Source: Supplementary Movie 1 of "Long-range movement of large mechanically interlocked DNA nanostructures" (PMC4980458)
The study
The authors build interlocked structures (rotaxanes) from DNA origami, in which a ring is closed around a stiff axle, and test whether the ring can move relative to the axle. There are no cells; everything is synthetic DNA.

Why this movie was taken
It looks at the longest tracks, axle modules without stoppers (bundles of 10 DNA helices) polymerised into long filaments carrying R1 rings. R1 is a tube about 35 nm long with a 15 nm inner diameter. Rings are first attached to the axle by sticky ends; release strands are added to disconnect them. The sample lies on mica in magnesium buffer, which holds it electrostatically, and is imaged by fast scanning atomic force microscopy. There is no dye: the grey level comes from the AFM signal. The tip builds each image line by line; the slow scan axis is probably vertical here. Single panel. The paper gives a 19.5 Hz scan rate and 0.076 frames per second (about 13 s per frame). No clock or scale bar is visible in the frames supplied.

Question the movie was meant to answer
Do the rings and filaments change position or shape during repeated scanning, and if so, where and how?

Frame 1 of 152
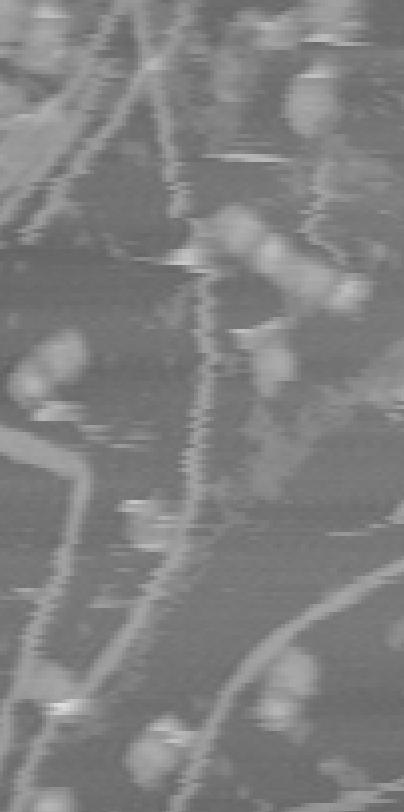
This system is a molecular ring on a track, built entirely from DNA. The tracks are ten-helix axle modules joined end to end into stiff filaments. R1, a short tube about 35 nm long with a 15 nm bore, is closed around the axle. Sticky ends first hold it in place; once release strands disconnect them, only the mechanical link should remain, leaving the ring free to slide or turn. These axles lack stoppers, so a ring could also leave at an open end. Here, magnesium bridges the DNA to mica, and that adhesion competes with thermal motion and the tip's push.

At the start, long filaments lie flat, some crossing or bundled; one on the left bends sharply, perhaps at a weak joint. Taller rounded bodies, probably R1 rings singly or in short rows, sit on or beside the filaments and also away from them. One row meets the central filament where its contour is interrupted. Contact in projection does not prove threading, and some bodies may be free rings or aggregates.

Streaks at several bodies suggest loosely held DNA shifting between scan lines. The serrated filament edges could be lateral fluctuation or line-to-line scan jitter. One frame cannot show sliding; later positions along each axle must.

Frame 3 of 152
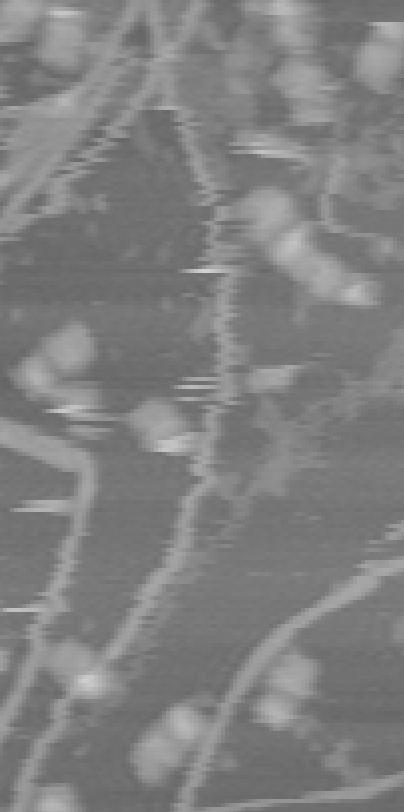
Two objects change place at the central filament. A body beside its middle lies roughly two ring-lengths farther up the axle than in the first frame. The crossing and the row moved only about half a ring-length and together, as drift would, so drift cannot explain the jump. It fell within about one scan, and the body has since stayed near its new place. A released R1 sliding by thermal motion would do this, but so would a loose ring pushed by the tip or a different ring landing there; its identity is inferred. The second object is taller and sits on the axle's own line. It registered as brief slices beside the row at first, just below the crossing one scan later, and near the row again now, so it moves while the tip images it. That makes it at least as good a candidate for a threaded ring.

The upper axle shifts mostly with the crossing and row, so little of this is bending. A kink has appeared below the moved body, probably as magnesium-mediated contacts with mica let go and re-form. The axle's contour now runs almost unbroken past the row, so the earlier interruption was probably lateral displacement during scanning, not a break. The row holds together, suggesting its members are bound to each other or to the mica.

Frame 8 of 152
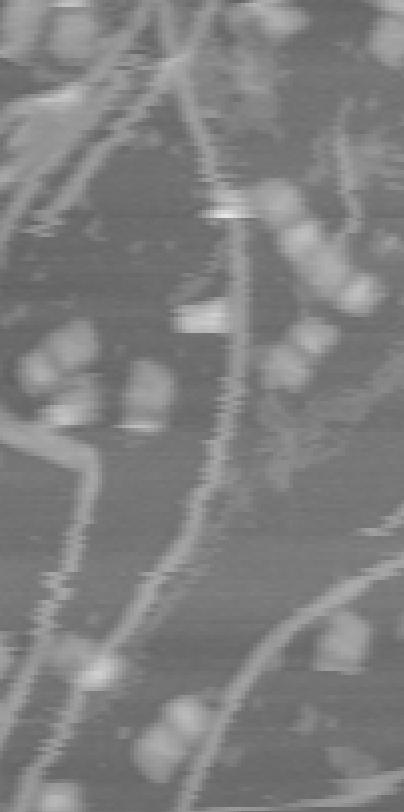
Two tall, loosely held objects now show at the central axle, and they may not be the same kind of thing. One rides on the axle's line: it left slices at changing heights, from just below the crossing to beside the row, and now registers at the row's upper end, cut off flat. A released ring moving within a scan would do this; so would free rings binding briefly or the tip dragging a loose ring. The other is a block on the axle's left flank, between two and three ring-lengths farther from the crossing. It lies next to the free end of a thin strand that branches from the axle, and the axle runs past it uninterrupted. A body held by that strand fits better than a ring threaded here.

The body I proposed as a sliding ring stayed nearly still and now lies clear of the axle. A closed ring cannot leave sideways, so its earlier jump probably was not sliding. The kink has gone and the axle now follows a smoother curve, probably as strained magnesium contacts with mica re-formed.

Nearby bodies also exchange or rearrange: one right of the axle became a stable pair, while the pair beside the curved filament became a single, displaced body. The row holds.

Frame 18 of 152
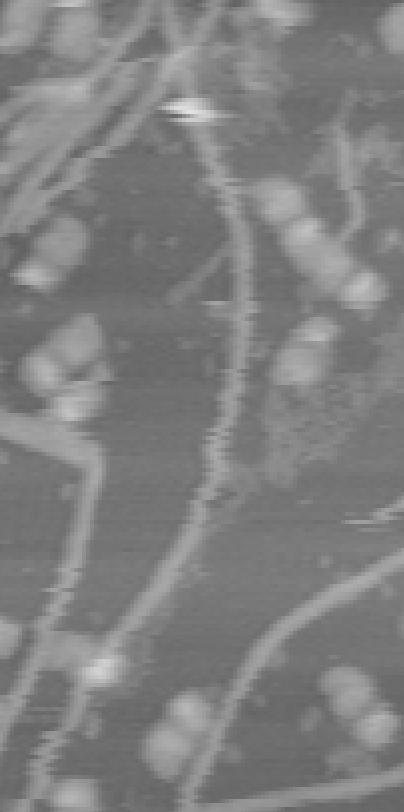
The tall object on the axle's line has become a strong candidate for a released, mobile ring. It first stayed beside the top of the row for several scans and was once imaged as a whole rounded block. Then it began to alternate: in the last five scans it registered just below the crossing, at the row, below the crossing, at the row, and now below the crossing again, some two and a half ring-lengths apart. The crossing and row held still, and each time the other site showed bare axle. Confinement to the axle suggests a threaded R1, and its height fits a ring propped up by the filament inside it. Such a regular alternation is odd for thermal sliding, however; a tip that pushes the ring, scanning in opposite directions in successive images, would produce it.

The second tall object, on the axle's left flank, shifted over a short stretch, vanished while streaks appeared farther down, and returned as ever thinner slices. It stayed beside the axle near the branching strand, so it is more likely tethered or loosely stuck than threaded.

My earlier sliding candidate disappeared as a similar body appeared two to three ring-lengths away on open mica, so it was probably an unthreaded ring re-adsorbing. The body beside the curved filament alternated between single and two-lobed, so my "exchange" was probably one mobile particle captured incompletely.

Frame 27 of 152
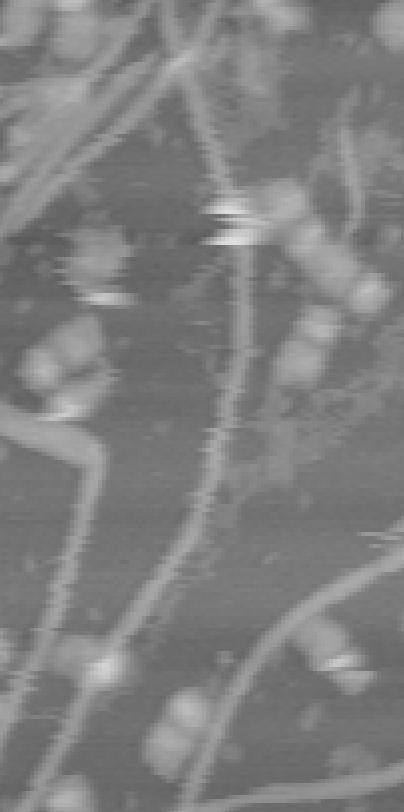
The ring candidate keeps changing sides with every scan: it registered at the row, then just below the crossing, then at the row, without missing a turn through all nine scans of this interval. The two places lie about two and a half ring-lengths apart. Two scans caught it at both places, and when it sits at one the other shows bare axle, so one ring fits better than two. So strict an alternation is not what free thermal hopping predicts. The likeliest cause is the tip, which probably scans away from the crossing in one image and back toward it in the next, pushing the ring along the axle before it. In another DNA-origami assay, fast scanning broke even streptavidin-biotin bonds, possibly by lateral force (PMC7496922). The motion still shows that the ring travels along the axle with little resistance and returns, as a released, threaded R1 should; threading remains inferred. The runs toward the crossing end at nearly the same place, perhaps because the crossing filament blocks the track.

Bodies off the axle move differently. The one to its left is loosening and has drifted over open mica, the lower-right pair has shifted against the curved filament, and the pair right of the axle pivoted and returned. The row holds.

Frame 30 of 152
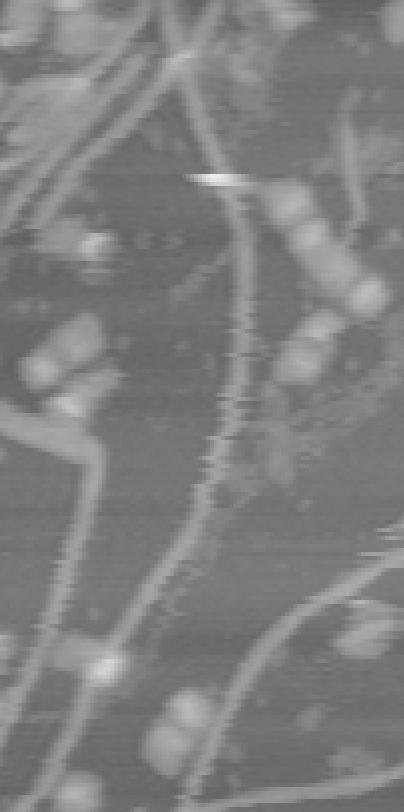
The ring candidate keeps to its scan-by-scan alternation: just below the crossing, then at the row, and now on its way back as a thin streak between the two. This last scan should belong to the series that runs toward the crossing, so the ring probably moved less far this time. Each slice is much shorter than a ring, so the ring slipped away from the tip line within a fraction of a second. The intermediate position weakens a picture of two fixed stations: the track is probably continuous, and the ring stops wherever the tip passes over it. When the ring is away, bare mica separates the row from the axle, so the row is not threaded there. The tall body low on the same axle stays put, perhaps still docked or held by mica.

The lower-right pair has left the curved filament sideways, so neither member was threaded on it. At upper left, an outer filament of the bundle has swung away from its neighbour, toward the loose body, as lateral contacts gave way.

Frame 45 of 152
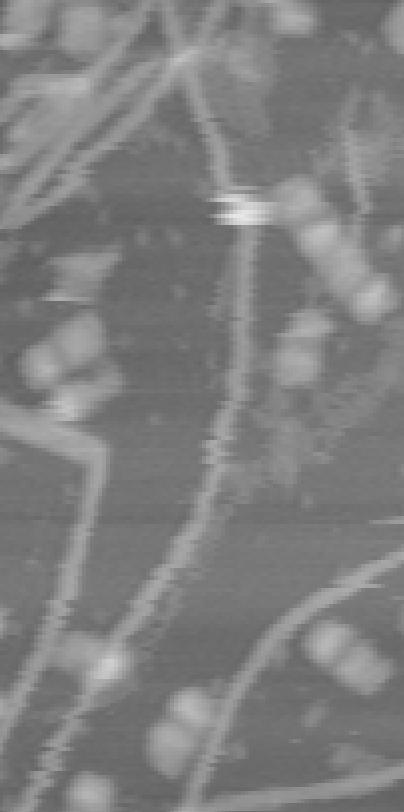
The ring candidate divides this interval equally between two places. Every scan that leaves it at the row is followed by one that leaves it just below the crossing, fifteen scans in a row. It has no preference for the row; my "shorter stays" were the same alternation sampled unevenly. Beside the row it registers as a stack of split streaks over a full ring-length, near the crossing mostly as a thin slice, so the tip meets it several times on the way out and only briefly on the way back. Pushing by a tip whose slow scan reverses each image explains the regularity better than thermal diffusion. Small differences in where it stops beside the row suggest that the row is no fixed binding site.

Unthreaded bodies mainly rotate. The taller end of the loose body at left swings below its lower part, back to the side, then below again, probably pivoting about a patch held by magnesium; it finally slips toward the neighbouring pair. The two-lobed body right of the curved filament turns as one unit, so its lobes are probably bound together.

The faint strand left of the axle folds in almost parallel to it, its near end still on the axle. The splayed bundle filament swings back toward its neighbour. The low axle body remains put.

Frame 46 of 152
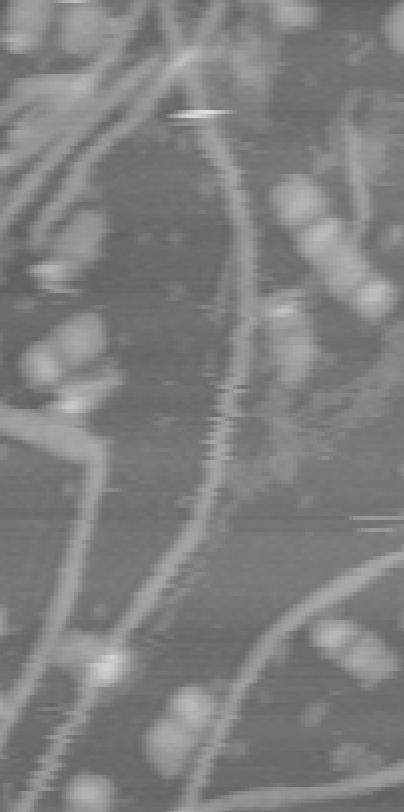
The ring candidate is back just below the crossing, about two and a half ring-lengths from the row, where bare axle now remains. The row and crossing stay put, so this is relative motion along the track. It is also the next beat of the scan-by-scan alternation, so it probably reports the tip carrying a released ring toward the crossing rather than a thermal hop. The ring registers for only a few scan lines, as it usually does here; a thin slice means that it slipped from the tip line, and says little about how firmly this place binds it. The axle's contour changes little as the ring leaves.

The loose body at left slid back from the neighbouring pair toward the outer bundle filament, which has splayed away again, so its earlier slip was reversible. The pair right of the axle has pivoted and now leans against it, bringing unthreaded rings into contact with the track. The low axle body stays put.

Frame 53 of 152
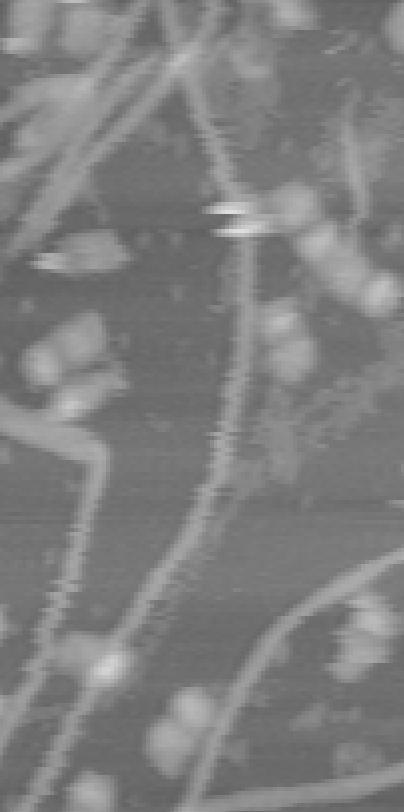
The ring candidate now sometimes holds its ground, and then its real shape appears. It stayed just below the crossing for two further scans, the first time as a nearly full block, and then stayed at the top of the row for two, again as a block in the second. When the ring resists, the tip passes over it and images it almost whole; when it yields, only slices remain. It then reached roughly one ring-length past the row, returned to just below the crossing, and is back at the row as split streaks, so the usual alternation has resumed. Passing the row shows again that this is a continuous track, with the row at most a weak obstacle. The reversals keep step with the scans, so they do not speak for thermal diffusion. They do show that attachments to the axle, the row or mica can hold the ring for tens of seconds and then let go.

The two-lobed body by the curved filament turned about a quarter-turn intact, and the loose left body pivoted as the splayed bundle filament closed beside it. The pair stays against the axle. The low axle body stays put.

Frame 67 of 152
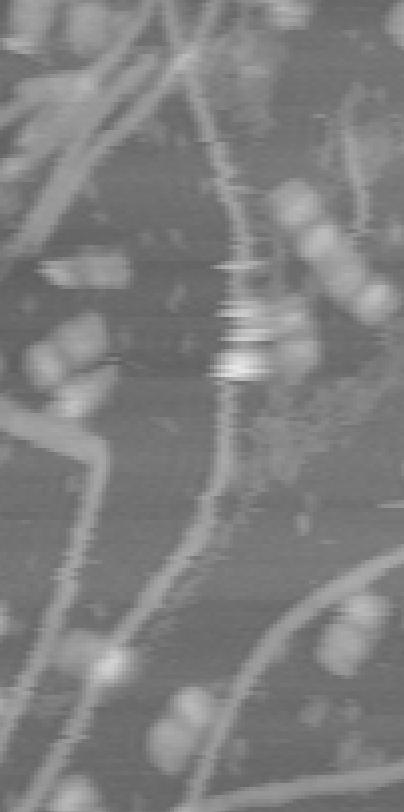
The ring candidate still returns to just below the crossing in every second scan, but the outward scans now carry it farther. They left it first as a full block between crossing and row, then beside or just past the row, and finally well beyond it. One outward scan caught slices near the crossing, at the row and about five ring-lengths below the row; the next scan found the ring back near the crossing. The current scan meets it repeatedly beside the pair right of the axle, most fully at the pair's lower edge. The order of the slices fits a ring that is pushed, slips ahead and is met again by a tip moving the same way, so a second ring is not needed. The track is therefore open over some eight ring-lengths, past row and pair alike, and whatever holds the ring along it is weak. Threading remains inferred, but a ring dragged this far without leaving the axle's line supports it.

The row and low axle body hold their places, while the unthreaded left body and two-lobed body mainly pivot, so free movement along a path is concentrated on this axle.

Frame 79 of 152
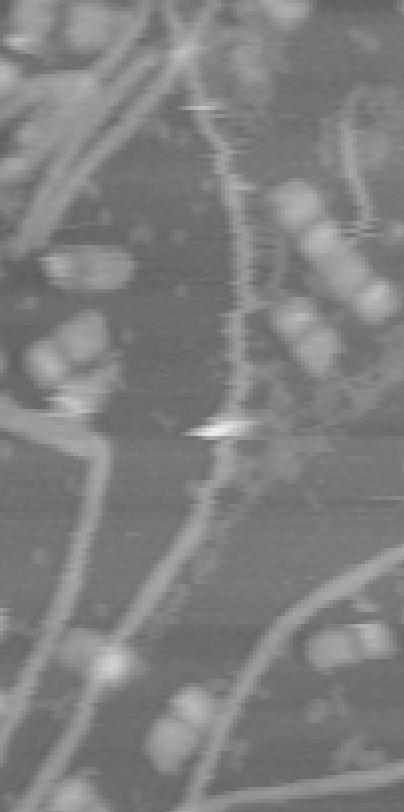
The ring candidate now works over a lower stretch of track. Outward scans leave it again and again at the bend of the axle, while return scans bring it only about one and a half ring-lengths back, to the pair's lower edge or just below it. This went on for about two minutes. It was therefore not at rest, although the bend does seem to resist the push: the ring stops there each time and once appeared as an almost full, slanted block. A patch of low material, perhaps loose DNA, lies beside the bend and could hinder it.

The last return scan took the ring all the way to just below the crossing and left the lower track bare. The current scan meets it there as a thin streak and then again at the bend, so one ring probably travelled about eight ring-lengths within seconds, with the tip. A second mobile object is not needed.

Elsewhere, the pair right of the axle has pivoted away intact, and the two-lobed body by the curved filament turned, returned and turned again. The row and low axle body stay put.

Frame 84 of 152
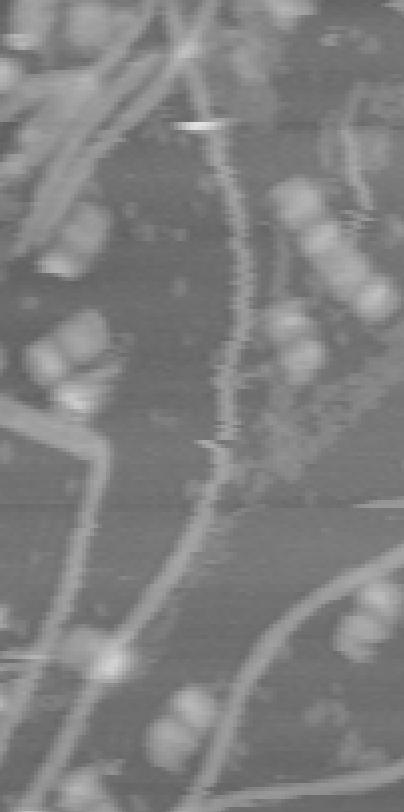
The ring candidate commutes over nearly eight ring-lengths of track. Return scans bring it each time to just below the crossing. Outward scans left it first at the top of the row and then at the bend, where it showed as a tall slice after brief ones beside the row and the pair. It now stands just below the crossing again, with only a small ragged step on the axle at the bend. One ring, pushed outward and back by successive scans, explains all of this; its outward stops differ, so the places that hold it do so weakly and by chance. Whether the ring would also slide this far without the tip cannot be told here.

Unthreaded bodies again mostly turn. The loose left body swung upright against the bundle, whose splayed filament has closed toward its neighbour, and the two-lobed body rotated toward the curved filament. The pair right of the axle shifted toward it. Streaks have appeared at the left filament beside the low axle body, probably a body that is not yet held. The row and low body hold.

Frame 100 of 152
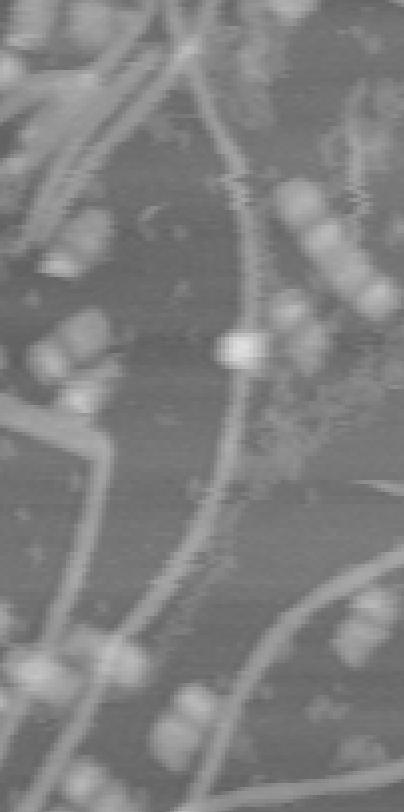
The ring candidate commutes at first and then stops dead. Outward scans took it to the bend, the pair or their neighbourhood, and return scans brought it back toward the crossing or, later, only as far as the pair's lower edge. For the last four scans it has stood beside the pair without moving, although the tip crossed it in both directions. It now appears as a tall, rounded block astride the axle, which enters and leaves it in line: the best support so far for threading, though not proof. A ring that resists several passes must be held. Contact with the pair's upper lobe, which it seemed to touch on arrival, could have stopped it, but a gap separates them now, so mica or the axle itself may hold it.

A body has settled on the left filament, where only streaks showed before, and has stayed for more than three minutes. The low axle body shifted sideways off the axle's line, leaving the axle traceable across it, so my view of it as fixed and docked on the axle now looks doubtful.

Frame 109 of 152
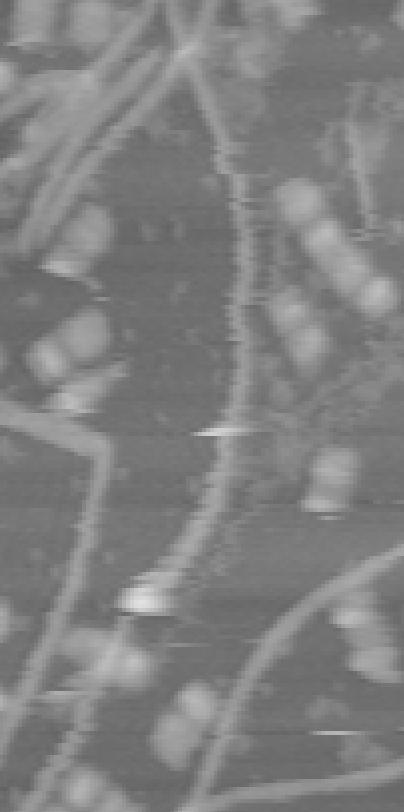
The ring candidate breaks free and reaches its farthest position yet, low on the central axle. It held beside the pair for two more scans, was pushed as slices to the bend, and then lay at the pair's lower edge for three. The next outward scan carried it some six ring-lengths: a streak at the bend, a partial block, then a tall block just above the low axle body. The axle was smooth above the ring's starting place and ragged along the stretch it travelled, as expected if the tip drives the ring and the ring jostles the axle. The return scan caught only thin slices near the crossing and row, so the ring went almost the whole way back. The current scan has it low again, with a streak at the bend that is probably the same ring in passing or loose DNA there. Staying on the axle's curve favours threading.

The axle steps sideways just below the ring, so its contacts with mica are giving way. The body on the left filament held for about five minutes and has now given way to streaks. A body newly adsorbed on open mica is probably an unthreaded ring; it appeared while the left-filament body was still in place, so that was not its source.

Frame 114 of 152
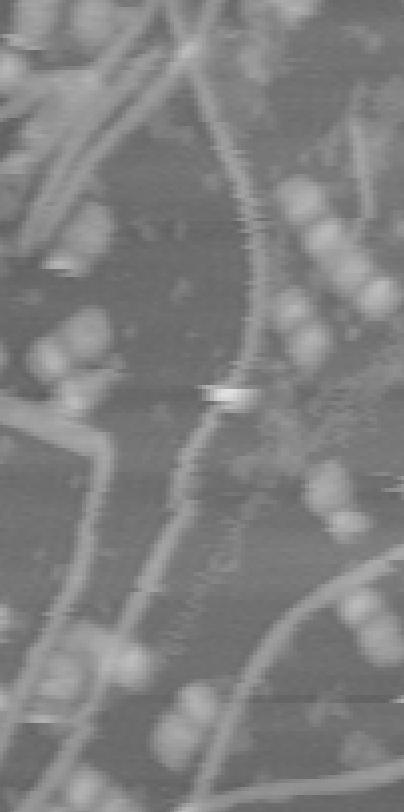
The ring candidate leaves its low position readily, so the low axle body held it at most weakly. A single return scan took it some twelve ring-lengths to just below the crossing. It then alternated, scan by scan, between there and a site low on the middle axle, and the last return scan brought it back only to just below the pair. Both outward scans show the axle ragged and streaked from the upper track down to the ring, but smooth beyond it. That pattern fits a ring pushed ahead of the tip and met several times; thermal diffusion gives no reason for the raggedness to end at the ring. No scan shows two full blocks, so one ring suffices.

The axle itself gives way: its lower middle kinked where the ring had been, later showed a ragged offset, then settled along a new line farther from the two-lobed body, probably as mica contacts broke and re-formed under the passing ring. The upper axle bows strongest now, with the ring well below.

Beside the low body, a rounded object persists where streaks were. The two-lobed body pivoted; the row holds.

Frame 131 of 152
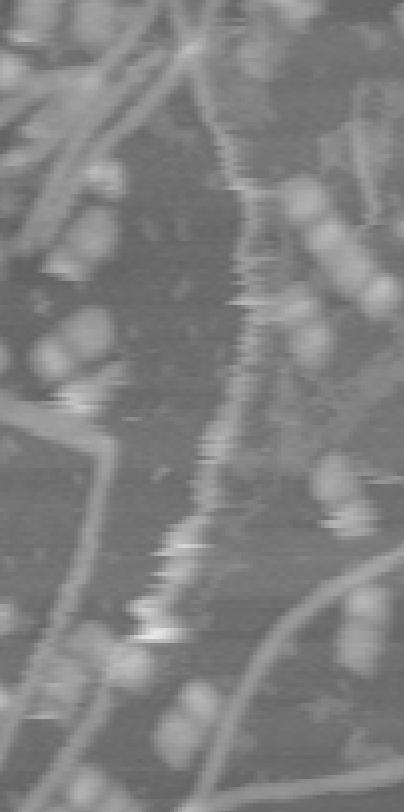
The ring candidate is driven over nearly the whole central axle. Return scans mostly end with it just below the crossing; outward scans leave it at varied places: just below the bend, beside the pair in several scans, near the top of the row, and twice low on the axle. In this scan it makes the longest passage yet, some thirteen ring-lengths, and registers as repeated slices ending just above the low axle body.

The axle is jagged where the ring has been swept along and smoother beyond it, and the jagged side changes with the scan direction. The ring probably loosens magnesium contacts and jostles the axle as the tip pushes it. These passages therefore show that R1 can be moved along the axle over long distances, but they are not a record of free thermal sliding. One scan showed two substantial blocks about two ring-lengths apart; a single ring that slipped ahead and was imaged twice explains that, although a second ring cannot be excluded.

A small body, probably unthreaded, has adsorbed beside the splayed bundle filament and stayed. The two-lobed body pivoted; the row and low body held.

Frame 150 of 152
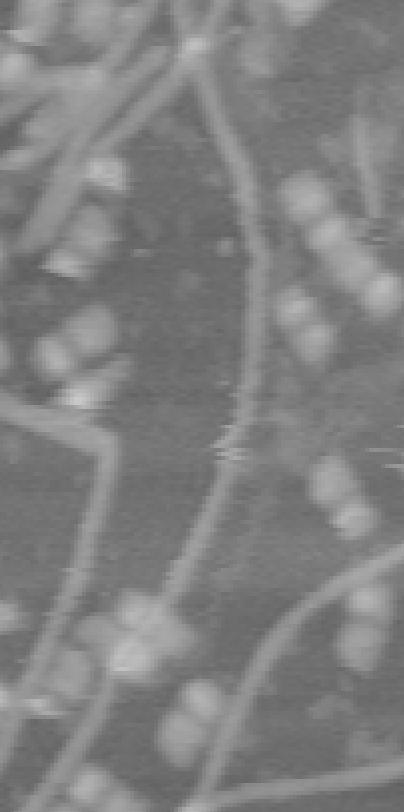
The ring candidate's long-range motion ends: it is trapped low on the central axle and then loses its tall profile. After the long outward passage it stayed just above or against the low axle body for eight scans, through tip passes in both directions, at times cut off and at times as a complete, rounded block. One return scan then showed it cut short, with a low lobe displaced to the right of the axle. In the next scan the tall part ended abruptly along one tip line, with the low lobe beneath. For the nine scans since, a broad, flatter cluster no taller than the free bodies has sat astride the filament. The ring probably jammed against the low body where the tip had pushed it, then collapsed, opened or flattened onto mica; the abrupt edge points to the tip as the trigger. A free ring joining the cluster could add to it.

No tall block appears elsewhere on the track, which favours one mobile ring. The axle above is now smooth, as expected if ring passage had made it jagged. A ragged spot persists at the bend, probably loose axle or DNA there. The low body can therefore be more than the weak obstacle I described.

The row holds; the two-lobed body briefly pivoted and returned.

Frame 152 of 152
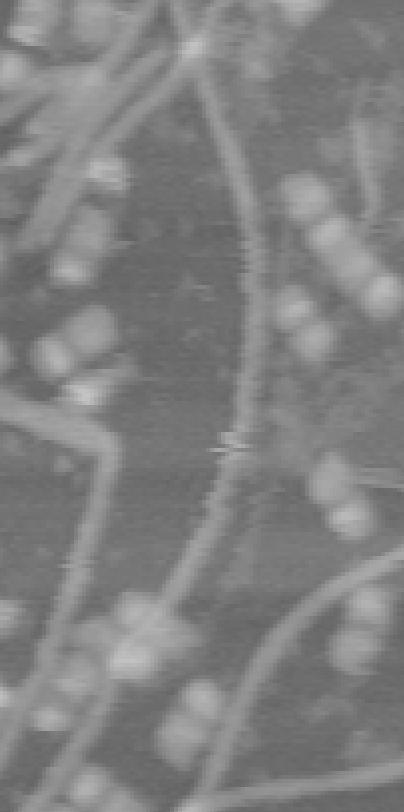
The ring candidate ends the movie immobilised: the broad, flattened cluster still sits astride the low central axle with the same outline, now for eleven scans, and no tall block appears elsewhere on the track. Jamming against the low body followed by collapse or adhesion to mica remains the likely cause, though an intact ring hidden in the cluster cannot be excluded. Nothing on this axle now follows the scan direction, which shows that the alternation needed the tall ring.

The axle keeps its position but is finely jagged again beside the pair and below the bend, with no ring visibly passing. It is milder beside the pair than when the ring was swept along there, so loosely held axle rocking under the tip, or scan jitter, adds to the effect of ring passage. The ragged spot at the bend persists, so something there, perhaps a frayed joint or loose strand, stays mobile.

Unthreaded bodies still make small turns: the loose left body swings its lower end back beneath it. Beside the left filament, a rounded end shows where there were streaks, probably because it now adheres better. The row holds.

